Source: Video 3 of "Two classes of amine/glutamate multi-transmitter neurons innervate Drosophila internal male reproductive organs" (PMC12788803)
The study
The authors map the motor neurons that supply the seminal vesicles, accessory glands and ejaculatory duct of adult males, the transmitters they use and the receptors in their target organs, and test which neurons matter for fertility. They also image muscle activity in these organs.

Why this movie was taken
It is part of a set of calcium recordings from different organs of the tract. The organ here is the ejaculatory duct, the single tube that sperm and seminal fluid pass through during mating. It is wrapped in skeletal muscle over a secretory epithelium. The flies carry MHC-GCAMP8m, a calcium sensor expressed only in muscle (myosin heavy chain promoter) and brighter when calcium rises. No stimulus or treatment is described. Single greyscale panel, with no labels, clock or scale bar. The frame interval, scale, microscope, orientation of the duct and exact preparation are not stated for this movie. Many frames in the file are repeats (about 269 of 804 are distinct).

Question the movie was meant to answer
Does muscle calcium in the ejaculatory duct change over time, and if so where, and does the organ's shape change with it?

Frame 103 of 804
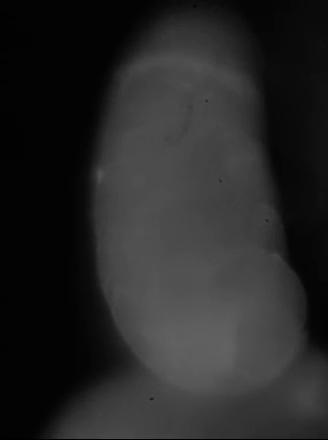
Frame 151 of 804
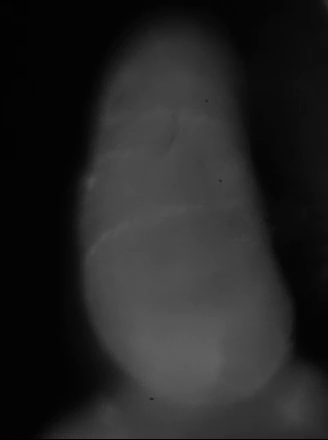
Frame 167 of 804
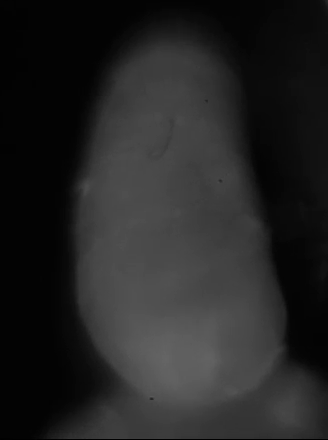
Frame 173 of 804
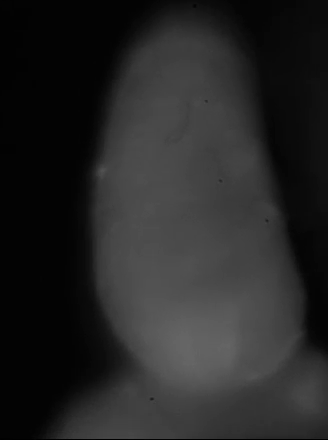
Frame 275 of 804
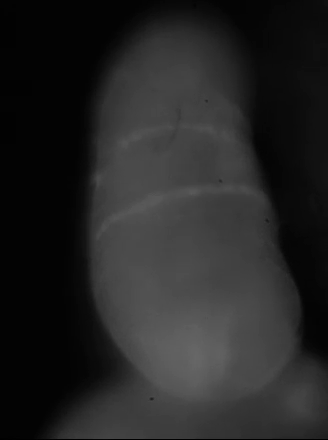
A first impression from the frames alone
Rounds of firing and quiet may recur at a roughly regular pace although individual fibres fire in shuffled order. Seen: quiet or near-quiet stretches fall around frames 92-103, 167-184, 230-253 (partial), 329, 403-413, 505, 596-613, 688 (partial) and 780, with fuller recruitment between them. These are roughly 65-100 file frames apart. Inference: a slow organ-level rhythm (nerve drive, circulating signal or network refractoriness) may gate many units that fire in no fixed order within a round. The notes describe lulls but do not test their spacing. Caveats: I placed the lulls by eye from sparse frames, two are only partial, many frames are repeats and real time is unknown.

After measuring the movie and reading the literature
Muscle lulls are real; steady rhythm is unproven
In one fly male reproductive organ filmed with a muscle calcium sensor, single muscle bands flash in changing combinations with about six shared pauses, but the pauses are too few and too uneven to show a steady organ-wide beat.

A regular pace is not established: the event-level test was negative, and the tests that would settle it (several organs, known frame rate, nerve block) cannot be run on this file.

What is seen is simpler. Thin muscle bands light up, fade, and are replaced by a different set. In 269 distinct, stabilised images, band-bright area falls from 3-6% to near zero at about six times: 167-181, 331, 407-437, 497-509, 583-599 and, more weakly, 689-703. So six of the reader's nine lulls are supported; those at 92-103, 230-253 and 780 are only partial.

The lulls are shared. Shifting each axial level independently in time gave a quiet fraction of 0.03-0.06 against 0.23 (0 of 1000 surrogates). I then tried to break this using unwarped frames, detrending, three time windows and coarse bins. The quiet fraction stayed above chance in 24 of 24 settings; a milder quiet cut did so in 21 of 24. Motion or bleaching is therefore unlikely to be the main cause. What links the levels is untested.

Regularity is weaker. Hand-placed lulls look even (CV 0.125), but automatic troughs are 44-102 file frames apart (CV 0.22-0.30). Power near 85 file frames is in excess in one analysis (p 0.014-0.026) but not in another (p 0.07-0.12). Autocorrelation and onset timing are not significant. The onset test finds a simulated rhythm 83-100% of the time when rounds fill up to 60% of a cycle, but only 15% at 80%. Compact rounds are therefore unlikely; broad ones remain open.

Order varies: over 7-9 rounds there is no consistent sweep, although some bands recur with nearly the same shape.

None of five other movies shows full lulls. They do show clear rhythms of another kind: 40 pulses in the Video 6 stalk and 16 travelling waves in the Video 9 duct. Video 3 resembles neither. It is captioned as duct peristalsis but looks like the seminal-vesicle sac of Video 6, while Video 9, captioned accessory gland, shows duct peristalsis. Captions or files may be permuted; I cannot prove it.

The nearest paper is the source itself, which describes spontaneous waves and 'seemingly random' contractions without the timing analysis. Irregular spontaneous duct contraction is known in beetles and myogenic activity in Rhodnius. What is left as new is shared lulls among individually flashing bands, in one organ of uncertain identity. Irregular, loosely coupled spontaneous activity is most likely (about 70%); a regular slow gate is about 15%.

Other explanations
1. A regular slow organ-level rhythm (about 65-100 file frames, perhaps slowing: peak 78 in the first half, 92 in the second). For: spectral p 0.014-0.026, band power p 0.009-0.021 against shifted bins. Against: autocorrelation, trough CV against shifted bins and onset Rayleigh all negative; spectral p only 0.07-0.12; 9-10 cycles, one organ. Not excluded: broad rounds filling about 80% of a cycle, which the onset test misses. About 15%.
2. Independent fibres with slow decay. For: onset clustering mostly absent (13 of 16 Fano settings not significant), though power is limited. Against: quiet fraction and amplitude variation exceed surrogates in 24 of 24 settings. About 8%.
3. Motion, focus or warping makes shared fades. For: the tip retracts around 157, 313 and 613, near some lulls; warp rings in early aligned frames. Against: grouping survives in unwarped frames and without the first 160-185 frames; lulls visible in raw frames; edge sharpness against activity r=0.04; tip position against activity |r| at most 0.21. About 5% as main cause.
4. Ordinary ejaculatory-duct peristalsis, as captioned. Against: no consistent sweep in 7-9 rounds, while the Video 9 duct shows 16 waves reaching five points in order. About 2%.

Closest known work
Nearest: PMC12788803 (opened), the same movie; reports spontaneous waves and seemingly random activity, with no timing analysis found. Left as new: a count of shared lulls and grouping beyond independent levels, in one organ of uncertain identity; not a clock.
PMC12324174 (preprint, opened): same text.
PMC7235380 (opened): Tenebrio ejaculatory duct contracts 'very irregular[ly]', about 2 per minute, and Zophobas about 3 per minute, in saline. Same: irregular spontaneous activity of a male duct. Differs: beetles, contraction frequency of the whole organ, no single-fibre calcium.
PMC10146185 (opened): in Rhodnius, denervated seminal vesicle, transparent accessory gland and ejaculatory duct are myogenic and contract spontaneously. Same: activity without nerves. Differs: species, impedance recording of contractions, no fibre-level grouping.
Norville et al. 2010 (nerve-independent duct peristalsis in Drosophila): not opened; known only through the source paper; a search did not find it.

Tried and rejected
Rigid registration left tip movement, so dense flow was added; it leaves ring artefacts in early frames. A first registration attempt failed on an argument. Warping as cause of the grouping: rejected, unwarped frames agree. Slow bleaching trend or busy early frames as cause: rejected, grouping survives detrending and dropping frames before 160 or 185. Autocorrelation peak at 177 file frames (p 0.016-0.02 in a wide lag window) dropped: the 60-120 window was not significant. A fixed top-to-bottom sweep (rounds from 178, 253 and 500, rho 0.57-0.80) failed over all rounds. No cycle in tip movement matched activity. Video 6 sac bands do not rise with the stalk pulses (0.056-0.067).

